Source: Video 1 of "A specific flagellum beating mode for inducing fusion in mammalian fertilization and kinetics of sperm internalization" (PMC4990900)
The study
The authors pair one mouse sperm with one egg and image the contact live, to time the events of fertilization and to ask whether sperm movement during contact matters.

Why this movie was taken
It is one of several example movies of single sperm on an egg, used to compare how the flagellum (tail) moves after contact. It is a side view, apparently made in a drop of M2 medium in a dish rather than in the authors' microfluidic chip. The egg is a wild-type metaphase II oocyte with its zona pellucida removed, preloaded with Hoechst 33342 (a DNA dye). The sperm comes from an Acr-EGFP male, was capacitated in vitro, and was chosen as acrosome reacted because it lacked green signal. The frames shown are grey bright-field images, a single panel with no colour, clock or scale bar. Frame interval is not stated; the egg is roughly 80 µm wide. The objective was 40x oil.

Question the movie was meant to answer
How do the flagellum and head of this sperm move relative to the egg membrane while the two are in contact?

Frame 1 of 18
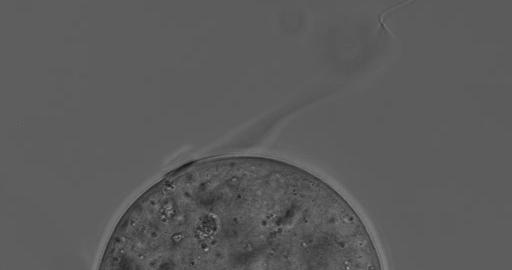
This sperm already appears to be in contact with the egg, its head lying nearly flat against the membrane: a dark, elongated body on the egg's upper shoulder is about 8 µm long by the egg's scale, right for a mouse sperm head. From near there the flagellum runs into the medium, blurred near the egg by defocus or beating and sharply bent farther out before leaving the field. One still cannot separate those causes, or show whether the head is bound firmly or fused.

The egg is a metaphase II oocyte, arrested until fertilization, and only its upper part is in view, with granular cytoplasm and a smooth outline. Without its zona pellucida, the sperm can reach the plasma membrane directly. From other work, the acrosome reaction leaves IZUMO1 exposed on the sperm head, where it binds JUNO on the egg; egg CD9 supports the later fusion. Dynein motors bend the flagellum by sliding its microtubules, and capacitation promotes the deep, CatSper-dependent bends of hyperactivation.

A tethered head turns that beating into pushes, tilts or rotations at the contact. The experiment asks which of these occur here, and whether such movement matters for fusion. Hoechst transfer could report fusion, but bright-field cannot show it.

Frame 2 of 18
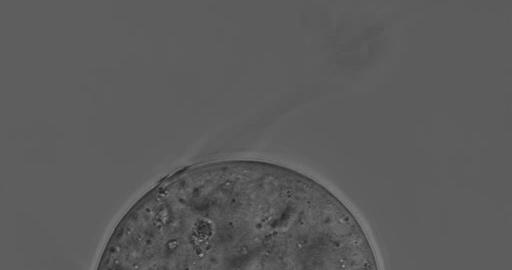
The sperm head stays attached at the same place while its flagellum changes position and the egg begins to turn, as expected if a motile tail works against a tethered head. The egg rotates about 2 degrees toward the head's leading end and shifts a little over 1 µm. The head moves roughly 2.5 µm, and the granules beneath it keep pace, so it has not measurably slid along the membrane. Its outline is fainter and more broken, which could mean a slight roll or tilt, but a small focus change would look similar.

The flagellum's sharp outer bend is no longer visible, and the part nearer the egg is fainter. Because the granules remain fairly sharp, the tail has probably swung out of the focal plane through dynein-driven beating. With an unknown frame interval, neither beat frequency nor the number of strokes between frames can be read.

The egg moved without obvious deformation. Flagellar thrust passed through the head is a likely cause: stage drift cannot rotate the egg, though flow could. Nothing here shows fusion.

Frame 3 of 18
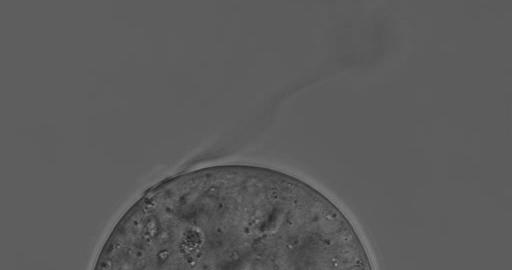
The sperm keeps turning the egg, now farther than in the first interval. Granules on the head's side drop while those on the far side stay nearly level, and those near the top travel sideways more than the egg's outline shifts. This fits an in-plane rotation of roughly 4 to 5 degrees plus a 2 µm displacement. The head moves about 4 to 5 µm with the granules just beneath it, so it shows no clear slip and is probably gripping the membrane. Flow could still contribute.

The turn runs away from the trailing tail, the direction expected if flagellar thrust pushes the head along the surface. The flagellum has gone from a gentle arc to a shallow S, with its near part lower over the egg, consistent with a bend travelling along the tail. The membrane looks slightly flattened beside the head, possibly from tension, but the overlapping tail could mimic that. A tight grip does not establish fusion.

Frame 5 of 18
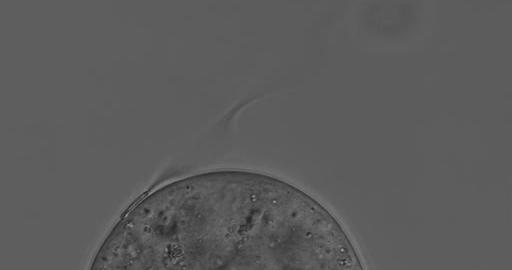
The sperm keeps turning the egg, probably by driving it head-first through a firm contact. The egg's granules rotate about another 9 degrees in the same direction, mostly in the second half of the interval, while the whole egg shifts 2 to 3 µm. The head travels roughly 8 µm, and the granules just beneath it keep pace, so again there is no measurable slip. Steady rotation toward the head's leading end favors flagellar thrust over drift, though flow is not excluded.

The head now looks like a thin, sharply edged sliver lying along the membrane, consistent with a flattened mouse head seen nearly edge-on; a slight roll or a better focus could produce this. The flagellum rises from the egg at a clearer angle, and only a curved stretch farther out is sharp, fitting a three-dimensional beat or blur from fast bending. With the tail lifted clear, the egg outline beside the head looks smooth, so the flattening I noted earlier was probably overlap. Fusion remains unresolved.

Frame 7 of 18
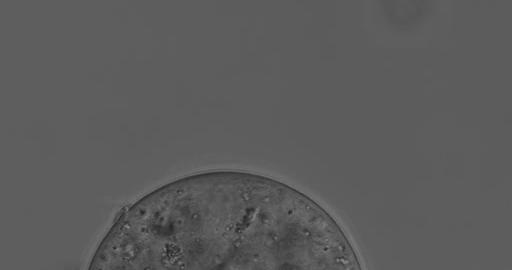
The sperm's push becomes unsteady, and the egg now rocks instead of turning steadily while the flagellum swings through depth. At mid-interval the tail near the egg shows as paired faint edges meeting at a sharp crossing, with more sharp points farther out. Overlapping strokes of a fast beat would leave that pattern, and a three-dimensional wave could add to it. The visible pieces span at least 80 µm, fitting one mouse flagellum. The tail then disappears while the egg outline stays sharp, most likely by swinging out of focus; a smudge low beside the egg, on the head's side, might be the tail pointing a new way.

At mid-interval the granules near the top have turned farther in the earlier direction while deeper ones have turned back about 2 degrees. A solid egg cannot do both at once, so the image was probably recorded line by line while the egg rocked. The net turn over the interval is only about 1 to 3 degrees. A changing thrust direction would explain the rocking, as would recoil once thrust eased.

The head shrinks to a compact, irregular body, then to a faint bump at the membrane. Its leading end ends within about 1 µm of where nearby granules predict, so a tilt, roll or loss of focus of the rest is likelier than slip. Fusion remains unresolved.

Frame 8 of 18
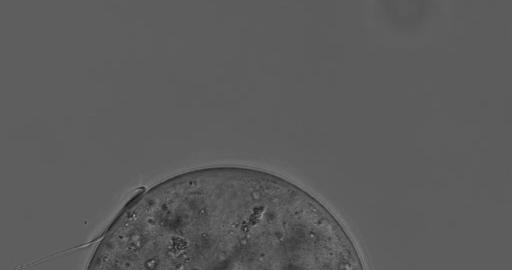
The sperm has apparently turned end for end on the egg and now seems to be pushing it the opposite way. The flagellum now trails down along the egg's flank and out into the medium, near where I noted the smudge, while what looks like the hooked tip of the head points toward the egg's top. The sharp, dark stretch along the membrane is about 18 µm, too long for a mouse head alone, so it probably includes the midpiece.

The egg's granules have reversed, rising on the head's side and moving sideways near the top: a turn of about 4 degrees plus a roughly 1 µm lift. Rotation again goes toward the head's apparent tip and away from the tail, supporting flagellar thrust, though recoil or flow could contribute.

The thickest part of the sperm, about 8 µm long, still occupies the place nearby granules predict for the head, so it has turned about its attachment rather than slid. A flagellum whipping around its neck while the head stays put could look similar, with the folded neck mimicking the hook. The tip stands slightly off the membrane. Fusion remains unresolved.

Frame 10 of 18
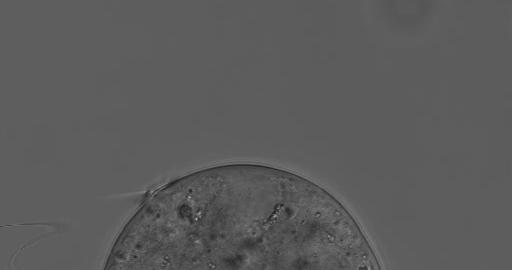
The sperm rocks on its attachment and keeps pushing, first turning the egg and then moving it bodily. The flagellum lifts off the egg's flank to point outward, while the head tip that stood off the membrane settles against it. This seesaw fits a swiveling contact and shows that the tip was only temporarily raised. Meanwhile the egg turns about another 2.5 degrees in the same direction.

The egg shifts away from the tail by about 5 µm in total, mostly in the second half, as flagellar thrust would predict, though flow could contribute. Many granules are then replaced by others while the outline stays sharp, so the egg has probably rolled out of plane. The head advances roughly 3 to 4 µm relative to the outline, but with few granules matching, I cannot tell slip from turning with the egg.

Farther out, the flagellum folds into a hairpin, a deep bend like those of hyperactivated mouse sperm, although a fast-moving tail recorded line by line could be drawn more sharply bent than it is. Its dynein motors are evidently still working, so contact has not stopped the beat. Fusion remains unresolved.

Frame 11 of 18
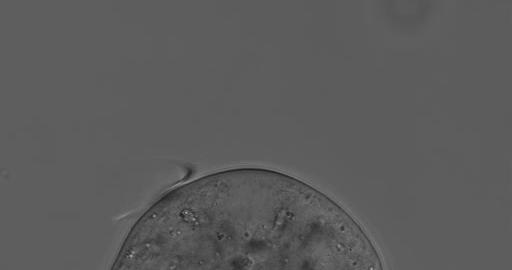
The flagellum is probably whipping from the flank toward the egg's top, while the head's place on the membrane stays occupied. A dark thickening lies along the membrane where the head was last seen, so contact seems to hold. From its end nearer the egg's top, a hooked, dark bend rises about 4 µm clear and curls back. With its faint continuation the bend is at least 13 µm long, longer than a whole mouse sperm head, so a recurved stretch of flagellum is likelier than a lifted head apex; a raised, defocused head overlapped by the tail cannot be ruled out.

A tail-like streak also still points outward from the flank end. One flagellum cannot leave both ends at once, so the image, if built line by line, may have caught the tail at two moments of a fast sweep. Such a sweep along the membrane would tug the head sideways in changing directions.

The distal hairpin has gone from view. The egg moves only another 1 to 2 µm, mainly away from the streak on the flank, while its granules change again under a still-sharp outline, suggesting further out-of-plane rolling or a focus change. Their poor match keeps slip unresolved. Fusion also remains unresolved.

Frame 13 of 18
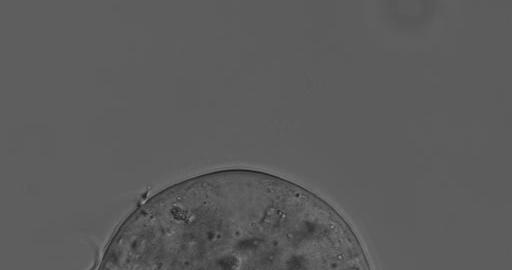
The sperm sweeps its flagellum over the egg's top and then apparently back to the flank, so thrust keeps changing direction. At mid-interval a blurred tail arcs from near the contact over the egg's shoulder, and a sharp zigzag stands in the medium above: dynein-driven bending is still strong, though fast movement during recording may exaggerate the zigzag. By the end, only a short curved piece beside the flank looks like flagellum.

The egg shifts about 3 µm, mostly as the tail crosses overhead, and dips slightly before rising again. This movement away from the overhead tail fits thrust through the head, though flow could contribute.

The head, hidden at mid-interval, reappears as a compact body projecting from the membrane, probably seen nearly end-on or tilted. Its base lies within about 1 µm of where the granules predict the flank end of the earlier dark thickening, so it may have stayed attached there while the rest tilted away or left focus. Slip of a few micrometres is possible only if another part of the sperm is now in view. The granules match better again and show little net rotation. Fusion remains unresolved.

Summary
A motile sperm stays at the surface of a zona-free metaphase II egg, and its dynein-driven flagellum turns that contact into force on the whole egg. Times are frame numbers, since the interval is unstated. Frames 14–18 repeat frames 1–5, so only 13 frames are distinct and the apparent return to the start is a loop.

In frames 1–5 the head lies flat on the membrane while the egg rotates toward the head's leading end, about 16 degrees in total, with no measurable slip. Around frame 6 the egg rocks back and forth, and by frame 7 the flagellum has left focus. In frame 8 the tail trails from the opposite end and the egg's rotation has reversed, adding about 6 degrees by frame 9. By frame 10 the egg has shifted about 5 µm and probably rolled out of plane. In frames 11–13 the flagellum apparently whips over the egg's top and back to the flank.

From other work, IZUMO1–JUNO adhesion precedes fusion; neither adhesion molecules nor fusion can be seen here.

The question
The movie answers much of it. The flagellum beats vigorously and swings from one side of the contact to the other along the egg surface: over the egg's top (frames 1–6), along the flank (8), outward (9–10), over the top again (12) and apparently back (13). The authors' caption calls this strong whiplash beating tangential to the membrane, in a sperm that cannot fertilize. The head moves with the granules beneath it (1–5), then pivots, tilts or rolls near the same contact (6–10). Clear slip was not found, but poor granule matching leaves it unresolved in frames 9–11.

Flagellar thrust best explains the egg's rotation and its reversal, though flow is not excluded. In the authors' low-amplitude example, the egg turned less than 0.3 degrees. Beat frequency cannot be read. The egg rocks while single images are recorded, apparently line by line, so instantaneous tail shapes are uncertain. This movie alone cannot show whether movement matters for fusion. In zona-enclosed eggs, vigorous beating with firm adhesion gave push-up head movements and fusion, whereas erratic beating that rotated the head tangentially did not [PMC12894720].

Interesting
1. The contact can act as a swivel: the tail changed sides by frame 8 while the head's footprint stayed where the granules predicted. Thrust may then be spent on turning rather than on pressing membranes together. Confidence: moderate for the swivel, low for its effect on fusion. Test: fast three-dimensional imaging with tagged IZUMO1 on the sperm and labelled JUNO on the egg, comparing tangential with push-up beaters.

2. One sperm can probably turn an egg vastly larger than itself, and the egg's outline shows no clear lasting deformation. Adhesion may therefore withstand flagellar thrust while the cortex resists bending. Confidence: moderate. Test: track beads in the medium to rule out flow, immobilize the flagellum or hold the egg, and measure force with a micropipette.

3. The beat continues throughout the 13 distinct frames. In other work, motility stops around fusion [PMC11560130], so persistent beating suggests that this sperm had not fused by then. Confidence: moderate for no fusion, since the duration is unknown. Test: follow beating and Hoechst transfer together in the same sperm.

